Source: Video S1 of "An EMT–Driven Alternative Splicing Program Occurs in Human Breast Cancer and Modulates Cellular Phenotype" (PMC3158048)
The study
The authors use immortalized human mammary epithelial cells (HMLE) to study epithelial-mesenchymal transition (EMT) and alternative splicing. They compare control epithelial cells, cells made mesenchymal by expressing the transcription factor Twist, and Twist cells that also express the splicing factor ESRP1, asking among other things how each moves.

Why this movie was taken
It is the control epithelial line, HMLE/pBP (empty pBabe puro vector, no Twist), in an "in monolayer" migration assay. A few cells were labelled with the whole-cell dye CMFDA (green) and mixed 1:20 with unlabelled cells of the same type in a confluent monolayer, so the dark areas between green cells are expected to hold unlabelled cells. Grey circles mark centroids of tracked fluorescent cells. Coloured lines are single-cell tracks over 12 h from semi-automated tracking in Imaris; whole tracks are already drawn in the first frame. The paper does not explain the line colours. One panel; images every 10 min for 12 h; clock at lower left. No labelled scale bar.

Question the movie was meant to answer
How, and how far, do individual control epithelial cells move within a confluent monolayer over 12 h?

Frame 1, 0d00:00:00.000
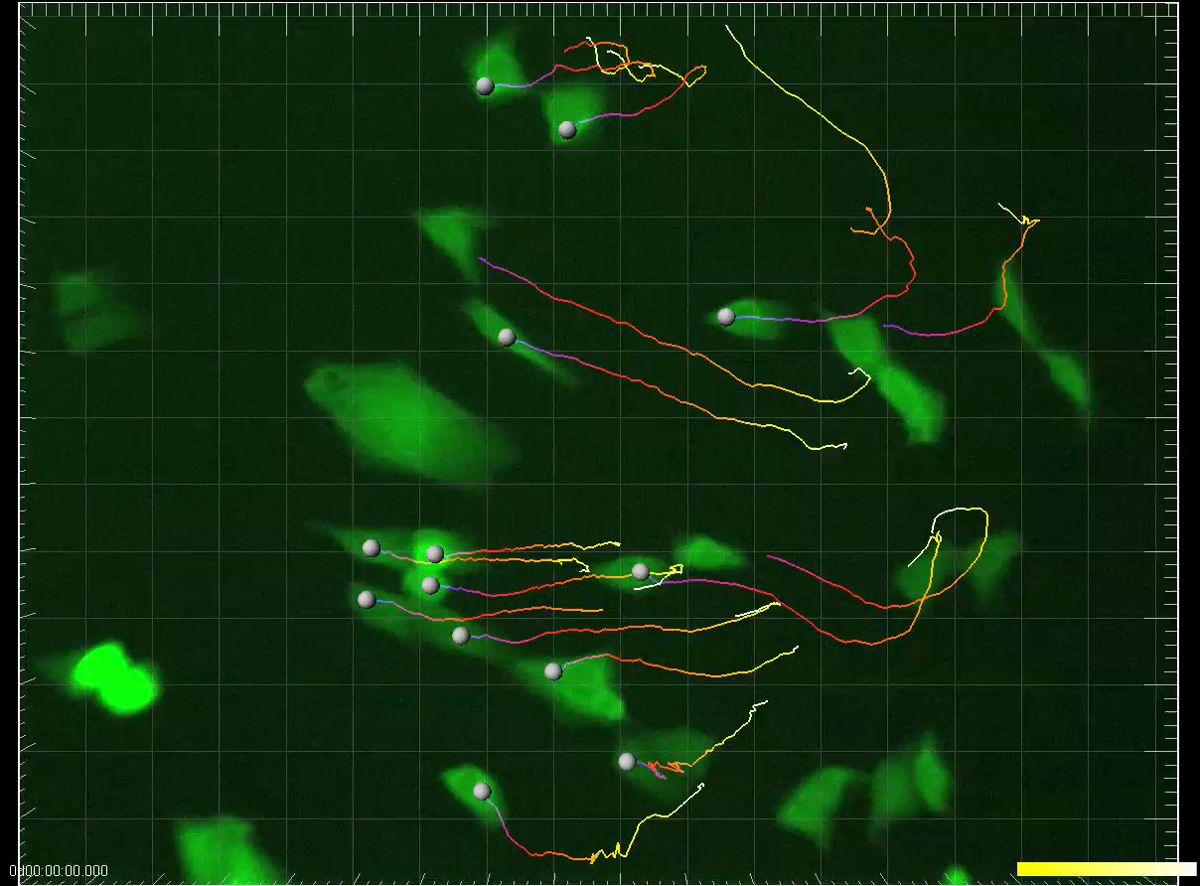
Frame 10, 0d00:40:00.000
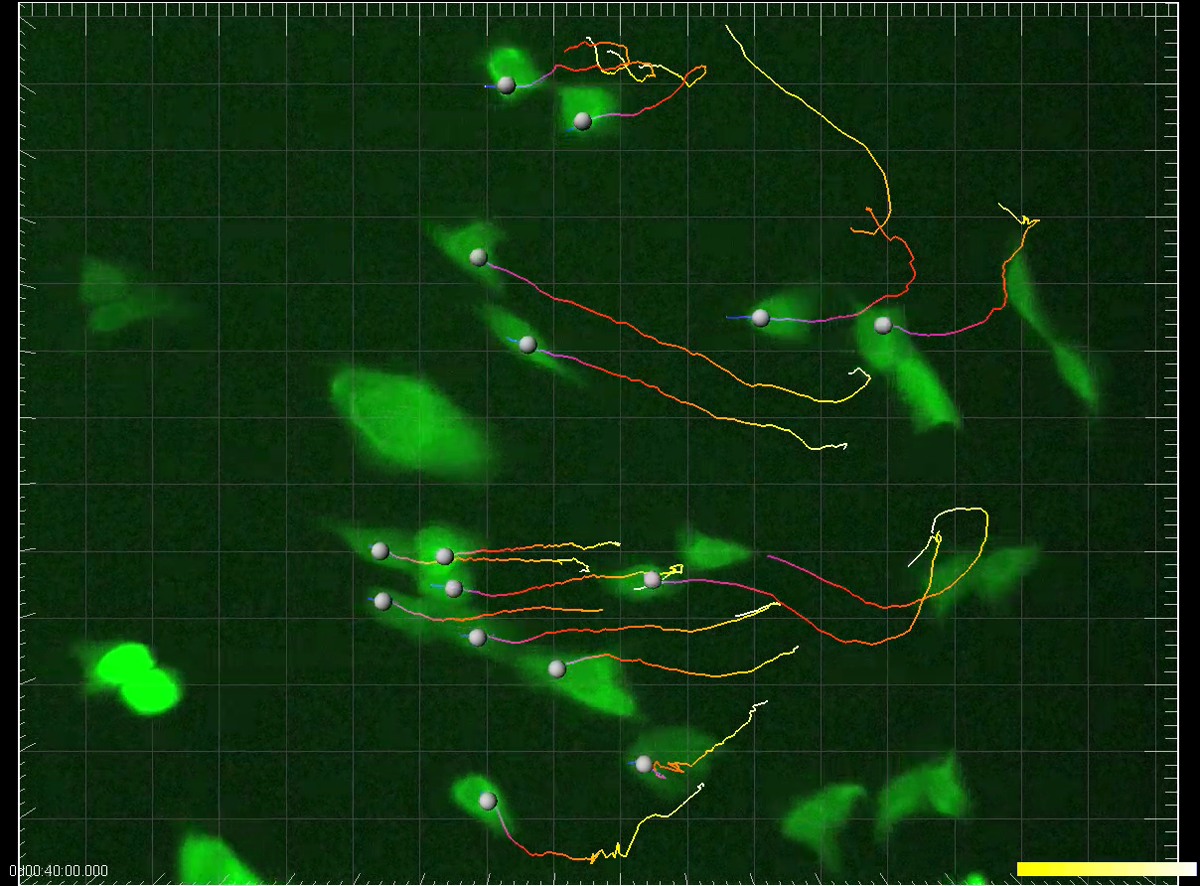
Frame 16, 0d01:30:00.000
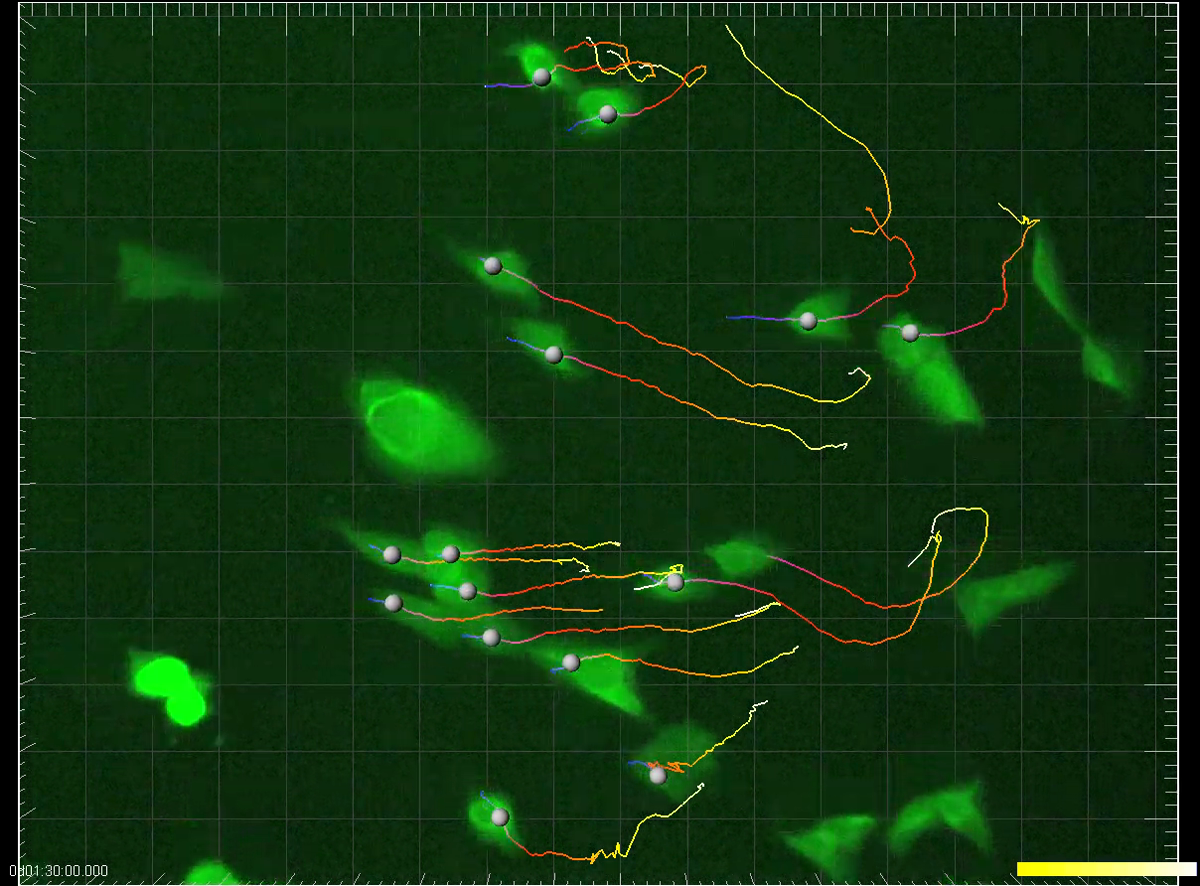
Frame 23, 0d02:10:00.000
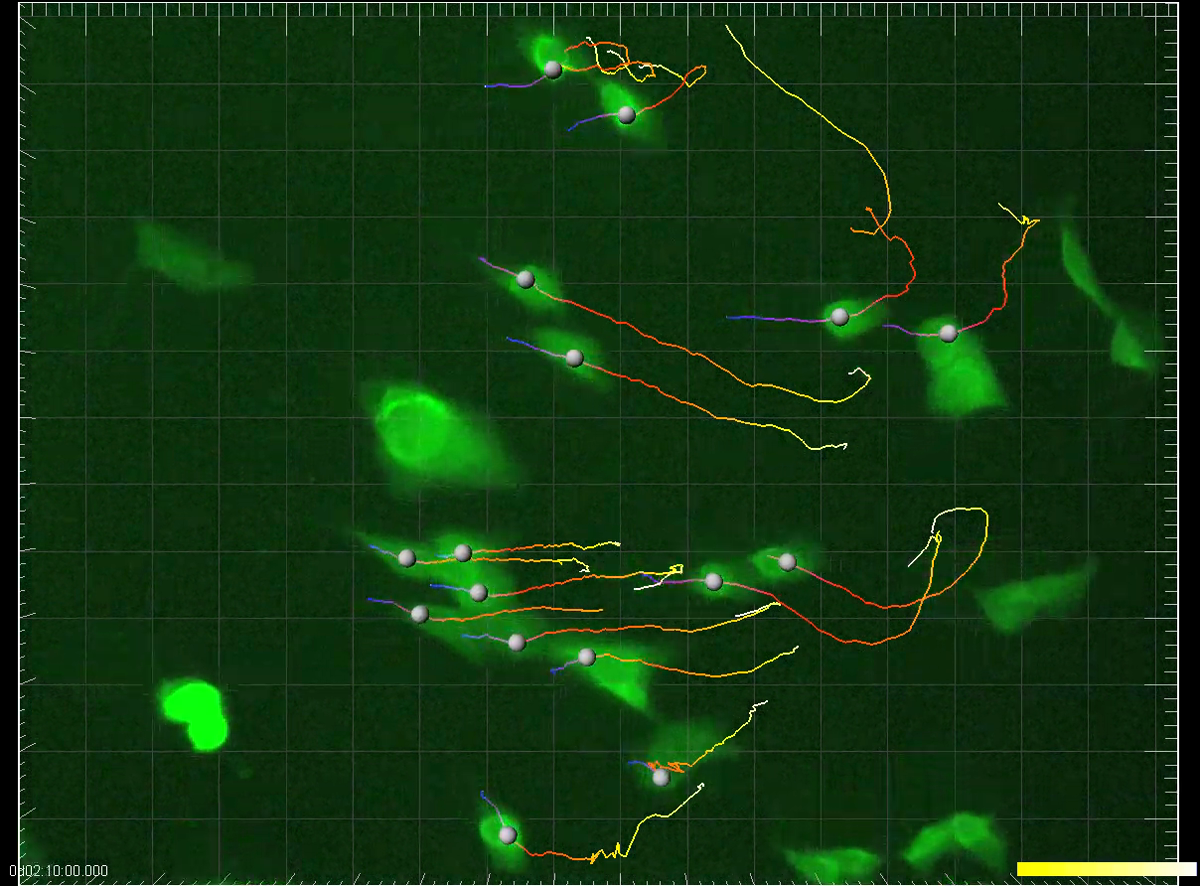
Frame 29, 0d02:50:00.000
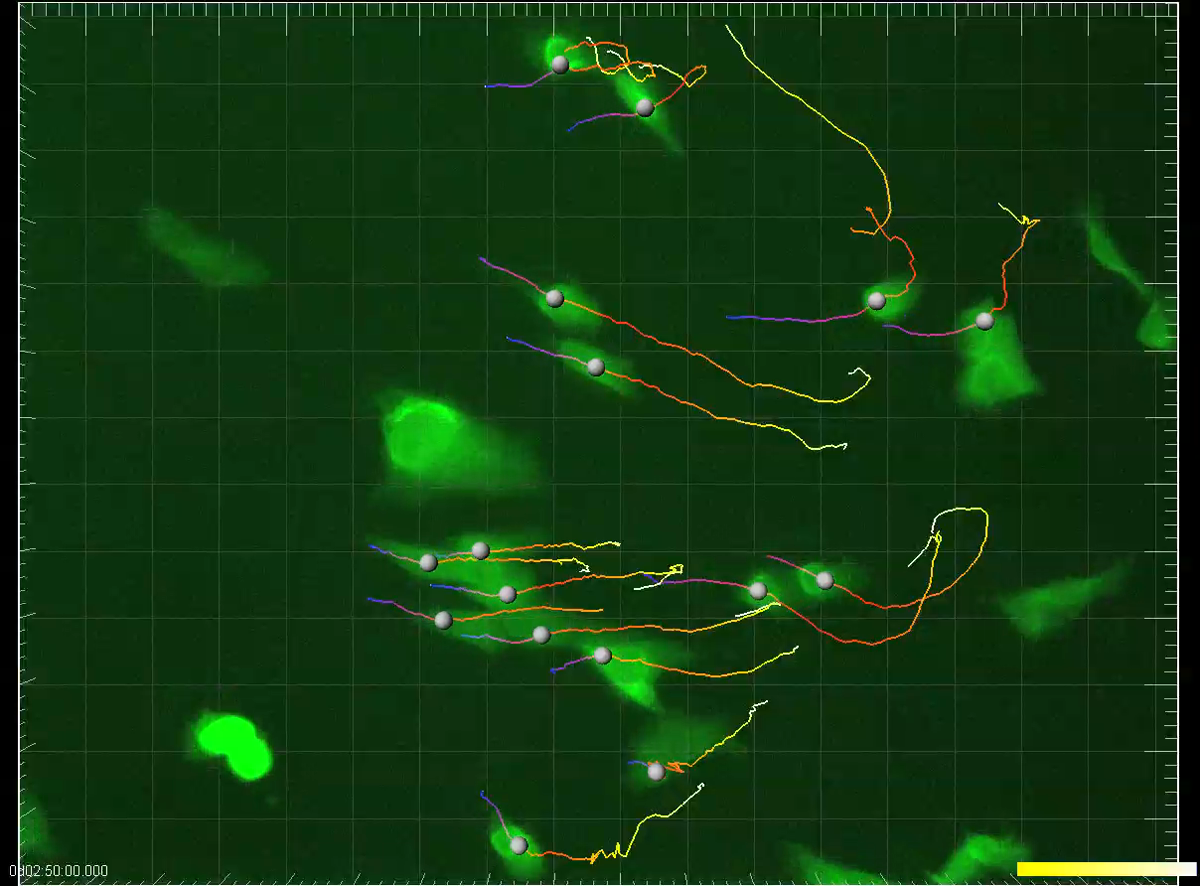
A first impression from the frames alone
Nearly all turning cells bend with the same handedness. Seen: the major bends are counter-clockwise as displayed. The lone spindle goes forward, then up, then back; its neighbour goes forward then up; the lead cells climb and hook back; the upper parallel mover curls up and back; the lower-border cell and the faint cell curve from forward to upward; the top pair loops up and back. The lower parallel mover is an exception. Late in the movie the untracked left-hand cells (large cell, rear faint cell, a newly arrived upper-left cell) move downward, which fits the same circulation. The notes treated the turns as separate local streams. Known: confluent epithelia form swirls, usually expected in both senses, and some cultured cells show a chiral bias. Inference: one broad vortex larger than the field is the simplest explanation; an intrinsic turning bias is more speculative. Neighbours are not independent samples, so this movie cannot separate the two.

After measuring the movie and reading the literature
Most control cells that turned, turned left
In one 12-hour film of a sheet of breast epithelial cells, 8 of the 9 labelled paths with a clear turn bent counter-clockwise as displayed, while 9 others hardly turned, and ordinary shared flow of the sheet is a simpler account than a built-in left-turning habit.

The first reader noticed that cells which change course in this control monolayer bend counter-clockwise. I re-measured it from the grey track markers and from segmented cell bodies, including cells the authors did not track.

The core holds in this one field. Of 21 paths, eight of the nine with a clear turn over 45 degrees bend counter-clockwise; nine are nearly straight and three reverse so sharply that no sign can be given. The spindle cell, its neighbour, a lead cell, the right-edge cell and the lower-border cell carry the effect. The list was too generous elsewhere: the front cluster goes mostly straight, and the top pair, with three markers on about two bodies, changes sign with the measure. Neighbours move together, so counts of cells overstate the evidence. Grouped by neighbourhood, seven groups contain a clear counter-clockwise member and one is clockwise, which is not beyond chance.

The first reader counted downward motion on the left as support. It fits a counter-clockwise flow field, but the large cell gets there by turning right, down, then left, a clockwise path.

The vortex idea is only partly right. For three hours labelled cells stream right together with no measurable curl. The stream then fades; the right side moves up and the left side down. Curl is positive from 6 to 12 hours even when whole groups are resampled. But a broad vortex predicts little. With groups held out, a steady linear field explains 4 percent of the velocity variance and a time-changing one 20 percent. The latter reproduces some turns, yet misses the lead pair, the lower-border cell and the large cell. Local streams inside the sheet must supply the rest; this is inference, because unlabelled cells are not visible.

A built-in turning bias is not needed, nor excluded. There is no second control movie. The Twist/ESRP1 movie has mixed signs, and the Twist movie leans counter-clockwise but its cells barely move. The paper's pooled control windrose seems by eye to bend both ways.

The paper prints these same tracks in Fig 6B and reports speed, path, displacement and persistence, not turning; Fig S7 is another assay. Swirl-like motion in confluent epithelium is established, and handedness is known in isolated or confined cells. My judgement: a real but ordinary flow pattern in one field, whose handedness this movie cannot generalise.

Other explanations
1. One broad vortex alone, as the first reader preferred, about 10%. For: late curl, up on the right and down on the left. Against: poor held-out prediction and far too little turning if steady; the large left cell reaches its downward motion by a CW turn.
2. Intrinsic turning bias of the cells, about 6%. For: 8 of 9 clear turns are CCW, and the local flows are not explained by the broad fit. Against: 9 of 21 paths stay straight, curl is near zero in the first 3 h, neighbours are correlated, the group count is not significant, and the pooled control windrose seems by eye to bend both ways. The clockwise evidence inside this movie is a single large cell.
3. Tracking or display artefact as main cause, about 4%. For: duplicate markers on the top pair and a marker hand-off on the spindle. Against: whole-body segmentation gives the same sign for spindle, right-edge and lower-border cells; drift cannot move cells in opposite directions at once. A mirrored display would change the named sense, not the agreement; the Fig 6B still has the same orientation.

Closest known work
Nearest: PMC7075903 (opened): confluent human corneal epithelial sheets and models show swirl-like velocity correlations over ten or more cell sizes, explained without built-in alignment. Same: large correlated swirls in a confluent epithelium. Differs: cell type, whole-field data, and path handedness is not in the passages read. What is left as new is only the same-sign count in one HMLE field.
PMC9820126 (opened): MCF10A islets and wounded monolayers, flow by PIV. Same: human mammary collective flow. Differs: wound and islet assays, no handedness in passages read.
PMC12387757 (opened): isolated Caco-2 cells show clockwise nuclear rotation; migrating cells excluded. Same: handed epithelial behaviour. Differs: inside single cells, opposite named sense.
PMC9922260 (opened): actin regulators set chirality in single cells and confined groups. Same: handedness in collectives. Differs: micropatterned, alignment not path turning.
PMC7757824 (not opened, abstract only): swirls in spreading monolayers.
My searches (8) found no paper on signed turning of HMLE in an open monolayer; the search covers titles and abstracts only.

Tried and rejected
Raw turning at 15-25 px: near-180-degree hooks flip sign with scale (T7 -134 at 25 px, +13 at 30 px; top marker -237 at 15 px, +165 at 25 px). Signed swept area: 15 of 20 positive and 1 negative, but with duplicated and stitched tracks, so support only. First segmentation run failed on saving, redone. Curl from tracked cells only peaked at 0.11/h in 1.5-h windows, against 0.058/h with untracked cells in 3-h windows or 0.080 at 6-9 h on another cell set; window and cell set both differ. Single-cell permutation p values were replaced by group resampling. My earlier view that one field-wide change of flow explains the turns was weakened by held-out prediction. The bright doublet was dropped. Windrose was not digitised.

